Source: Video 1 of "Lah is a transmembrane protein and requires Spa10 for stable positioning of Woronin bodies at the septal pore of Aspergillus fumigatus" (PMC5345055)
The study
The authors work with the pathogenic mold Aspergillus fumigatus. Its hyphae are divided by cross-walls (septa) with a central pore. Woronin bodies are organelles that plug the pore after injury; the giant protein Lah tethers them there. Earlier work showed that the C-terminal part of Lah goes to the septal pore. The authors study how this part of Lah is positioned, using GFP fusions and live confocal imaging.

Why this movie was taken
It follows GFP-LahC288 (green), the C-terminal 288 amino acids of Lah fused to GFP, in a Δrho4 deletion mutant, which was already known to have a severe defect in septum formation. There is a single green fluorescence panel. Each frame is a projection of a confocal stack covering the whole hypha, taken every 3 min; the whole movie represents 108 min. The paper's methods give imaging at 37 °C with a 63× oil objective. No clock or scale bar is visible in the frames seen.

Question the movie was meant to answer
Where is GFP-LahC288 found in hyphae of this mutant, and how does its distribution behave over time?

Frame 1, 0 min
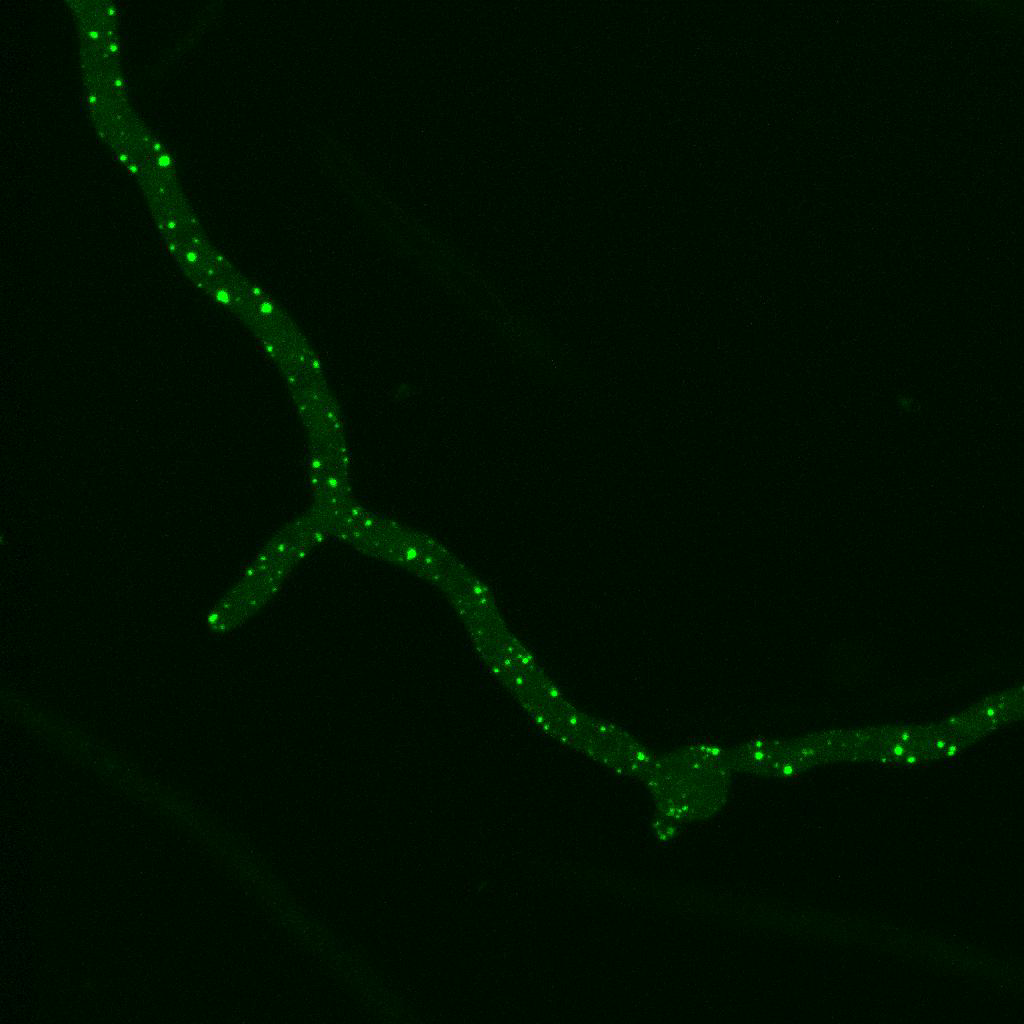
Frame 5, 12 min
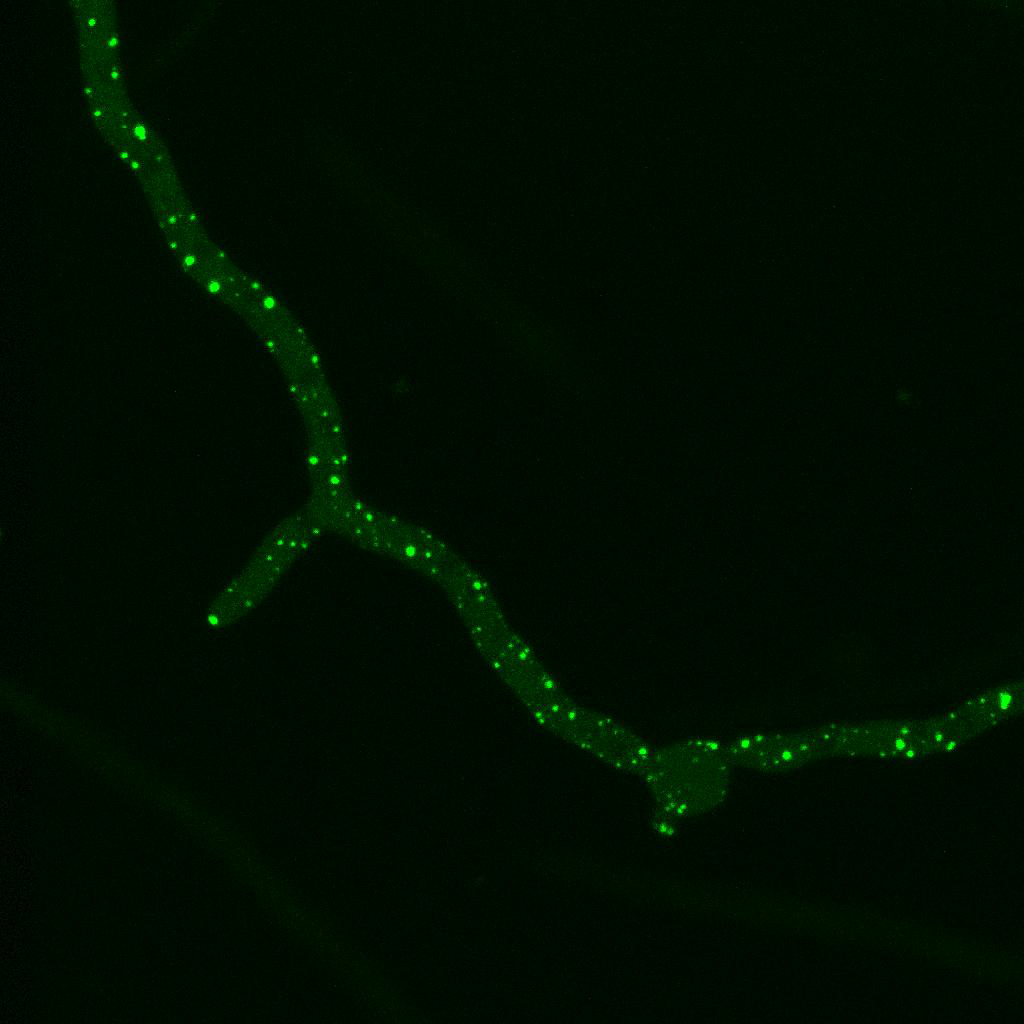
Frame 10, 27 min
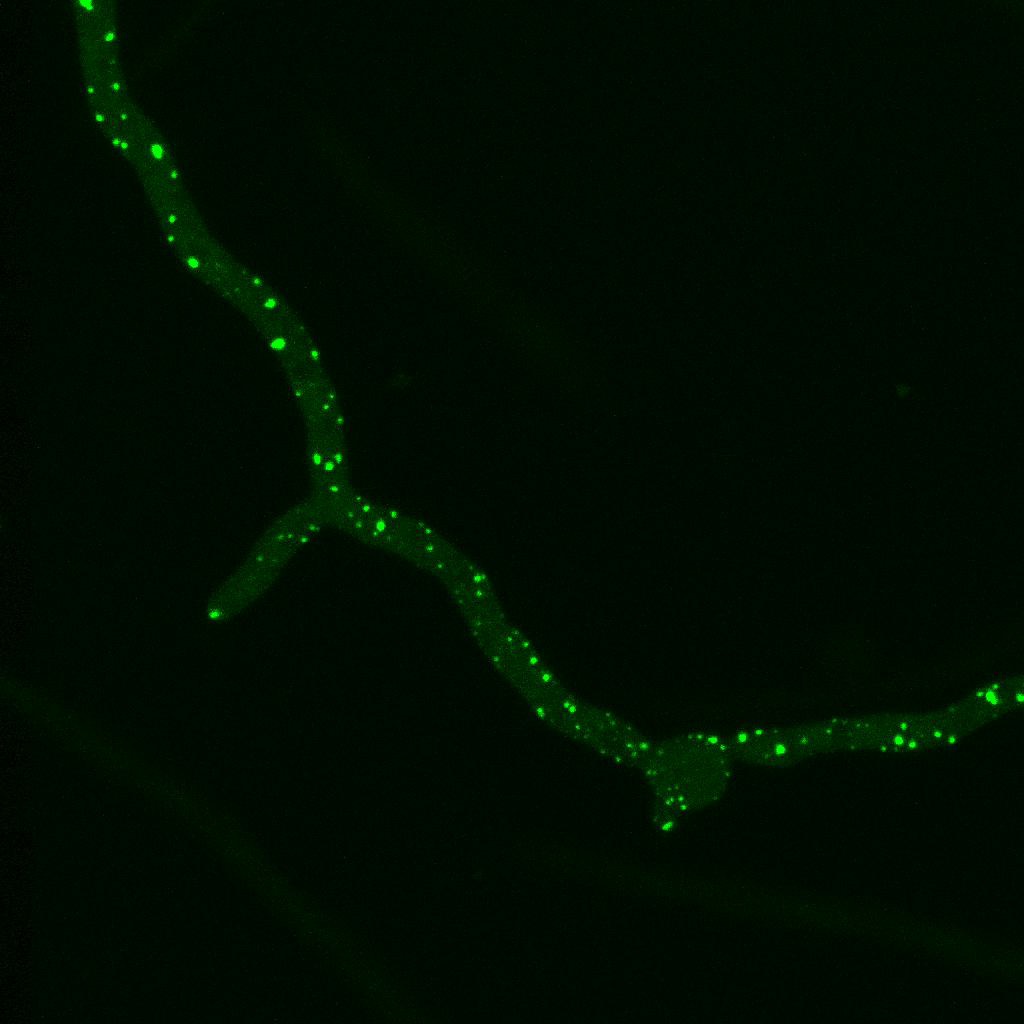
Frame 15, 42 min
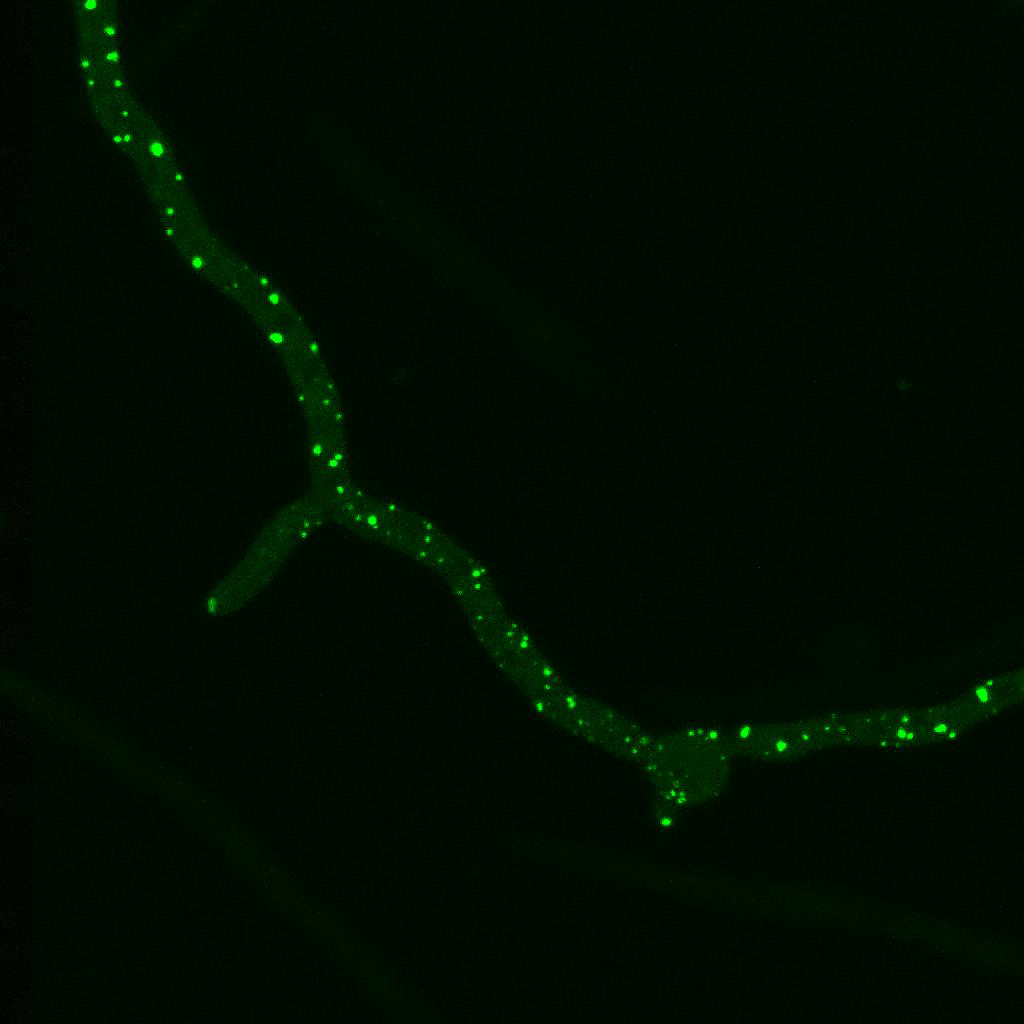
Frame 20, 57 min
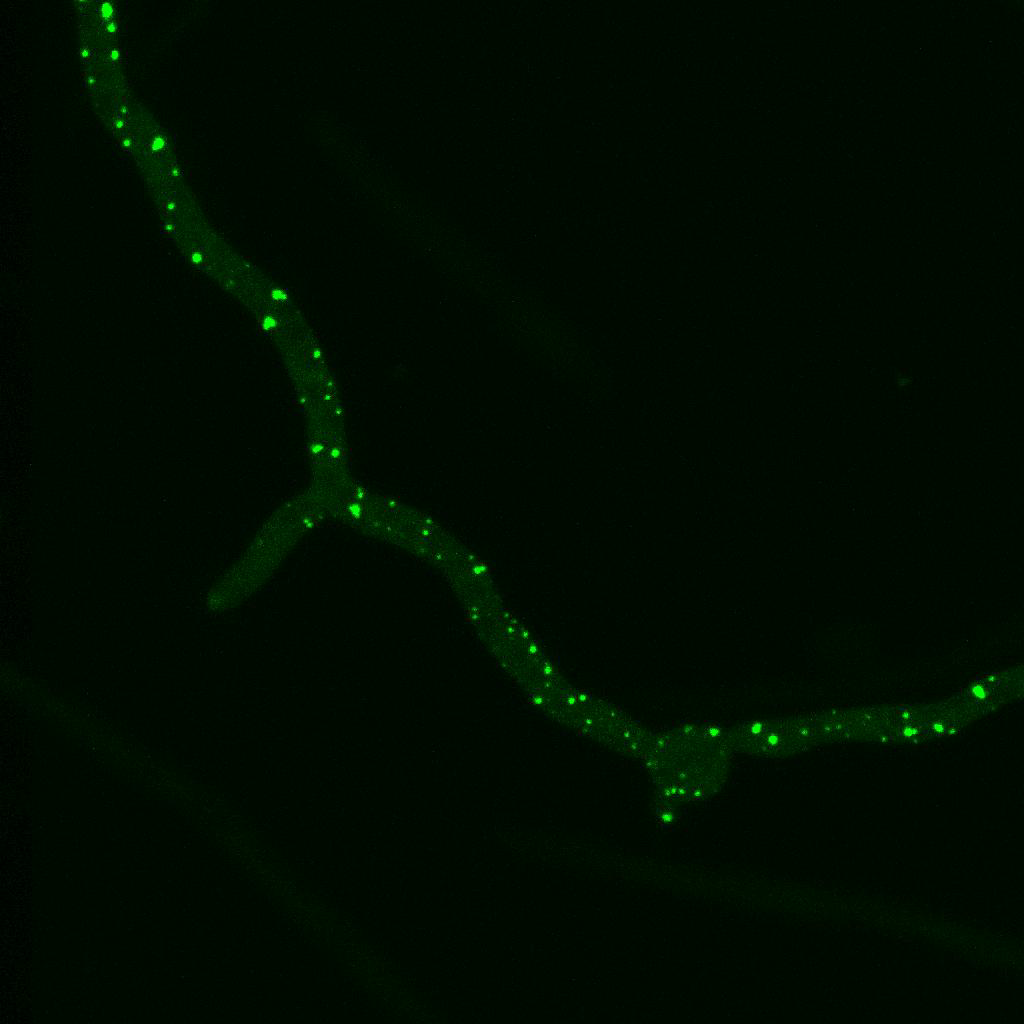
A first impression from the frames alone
Large assemblies hop past small neighbours that stay still, in both directions. A large body travels about two hyphal widths between 24 and 27 min, passing a smaller punctum that stays put. Another probably passes the lobed assembly beyond the spore by about 33 min, and others reverse direction. Passive diffusion should move small puncta more than large ones, and flow should move neighbours together, so neither fits well. Inference: intermittent motor transport or hitchhiking on organelles, alternating with cortical or crowding-based arrest. In A. nidulans, Woronin bodies make occasional two-way runs on early endosomes [PMC9882315], so the C-terminal part of Lah may engage a similar carrier.

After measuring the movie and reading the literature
Bright Lah clusters occasionally hop past resting neighbours
In one filmed hypha of a mold mutant that makes few or no cross-walls, bright clusters of the cross-wall anchor protein Lah mostly stay nearly still, but in about 2% of three-minute intervals one takes a longer step, and a few of these steps pass neighbours that stay put.

The tests that would decide the cause cannot be run here: there is one hypha, one movie, one frame per 3 min, no scale and no cytoskeletal or organelle marker. The one test of my own explanation that could be run came out negative (below).

Lah tethers Woronin bodies at the septal pore. In the rho4 mutant, its C-terminal part gathers into spots which the authors call stable, with limited motility in the membrane. The first reader saw large spots hop past small ones in both directions.

That movement is real. Of 1,131 bright spot-intervals, 24 contain a linked step of 12-80 px, against about 3 expected by chance linking. I set two aside as a probable linking error. Of the remaining 22, 7 pass a neighbour that stays within 5 px. Only two exceed one hyphal width. The clearest, at 24-27 min, covers 77.5 px (1.9 widths) with conserved signal, and passes a small punctum and an equally large body, neither moving 1 px. In the second case named, a body disappears beyond the lobed assembly by 33 min while a punctum 78 px away doubles. The gain roughly matches the loss, with about 4k units unaccounted for. It probably passed and joined. Steps go both ways.

The size contrast is weaker than claimed. Long steps are about as frequent in four brightness classes (1.4-2.2%), and one of the passed bodies was itself large. Brighter spots make somewhat more moderate steps than one mid class, but intervals touch and dim fast spots are lost. Some neighbours moved 6-10 px.

The cause is untested. Uniform diffusion and common flow fit poorly. Release from an anchor, movement by ordinary cytoplasmic motility and recapture is my leading inference, at about 50%. But before long steps, spots were neither more haloed (p = 0.155) nor farther from the flank (p = 0.98) than still spots. The off-flank, haloed body before the largest jump remains a single suggestive case. Motor runs, active diffusion and sliding in the membrane all remain open. Nothing supports the specific claim that the fragment engages an endosomal carrier; in A. nidulans that ride goes through peroxisomes and PxdA.

Nearest known is PMC9882315, with rare two-way Woronin-body runs. What is left as new is that Lah-fragment clusters, in this hypha, also step past resting neighbours. Searches found no such report. It is a modest addition to 'limited motility', worth sub-second imaging.

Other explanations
1. Motor or endosome-hitchhiking run as the mover of event A: about 40%. For: A. nidulans Woronin bodies run 4.4 um at 1.7 um/s, two-way, 39 of 390 movements. Against: no run is seen; 3-min displacement cannot separate it from random motion.
2. Active diffusion while untethered, as the mover of event A: about 35%. For: about 95% of peroxisomes and lipid droplets in U. maydis move diffusively with ATP. Against: if 77 px is 6-8 um (scale assumed), it needs D about 0.1-0.2 um2/s, high for a large body (my arithmetic).
3. Sliding in the membrane, including over the top of the hypha: about 15%. The projection cannot exclude it, and the source authors read the movement as in the membrane plane.
4. Uninterrupted passive diffusion at one rate per size: about 5%. Against: heavy tails; brighter spots are not slower. But loss of dim fast spots biases this.
5. Bulk flow moving neighbours together: about 5%. Against: neighbours mostly still. Flow carrying only a released body is not excluded.
6. Identity swap: about 3% for A, about 15% for B (signal balance is incomplete).
Items 1-3, 5 and 6 compete for event A; item 4 is about the population.

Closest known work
Nearest: PMC9882315 (opened): A. nidulans Woronin bodies make infrequent two-way runs (39 of 390; 1.71 um/s, 4.4 um) with peroxisomes that hitchhike on early endosomes, dependent on PxdA. Same: long rests, rare two-way moves. Different: organelle, species, 0.3 s imaging, motion type shown. Left as new: that clusters of the Lah C-terminal fragment in a rho4 mutant also take rare long steps past still neighbours and may join others.
PMC5345055 (opened): source; same movie, says only limited motility.
PMC4895713 (opened): U. maydis organelles switch between directed and ATP-dependent random motion. Same: two states. Different: cargo, organism, time scale.
PMC2690989 (opened): Neurospora LAH-1 links Woronin bodies to the cortex. Same: cortical anchoring by Lah. Different: no moving Lah clusters in passages found.
PMC4011870, PMC5656841, PMC5745230, PMC5176036: titles and abstracts only; no Lah cluster hops there.

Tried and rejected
Visible release before steps: not supported (halo p = 0.155; axis offset p = 0.98), so event A's halo, first read as a sign of a loose body, is downgraded.
Jumping as a property of large bodies: rejected (rates 1.4-2.2% in four classes).
Single-stage tracker with steps to 110 px: rejected, with 16% long links in the dimmest class; replaced by two-stage linking with a scrambled null. The 96 and 89 px links of a check and the frame 7-8 exchange pair are not used.
Slowing with time: steps >5 px stay at 6-9% throughout.
Isolation >16 px from neighbours: size trend kept, fewer tracks.
First version of the release and passing test returned nothing, and was rerun faster.

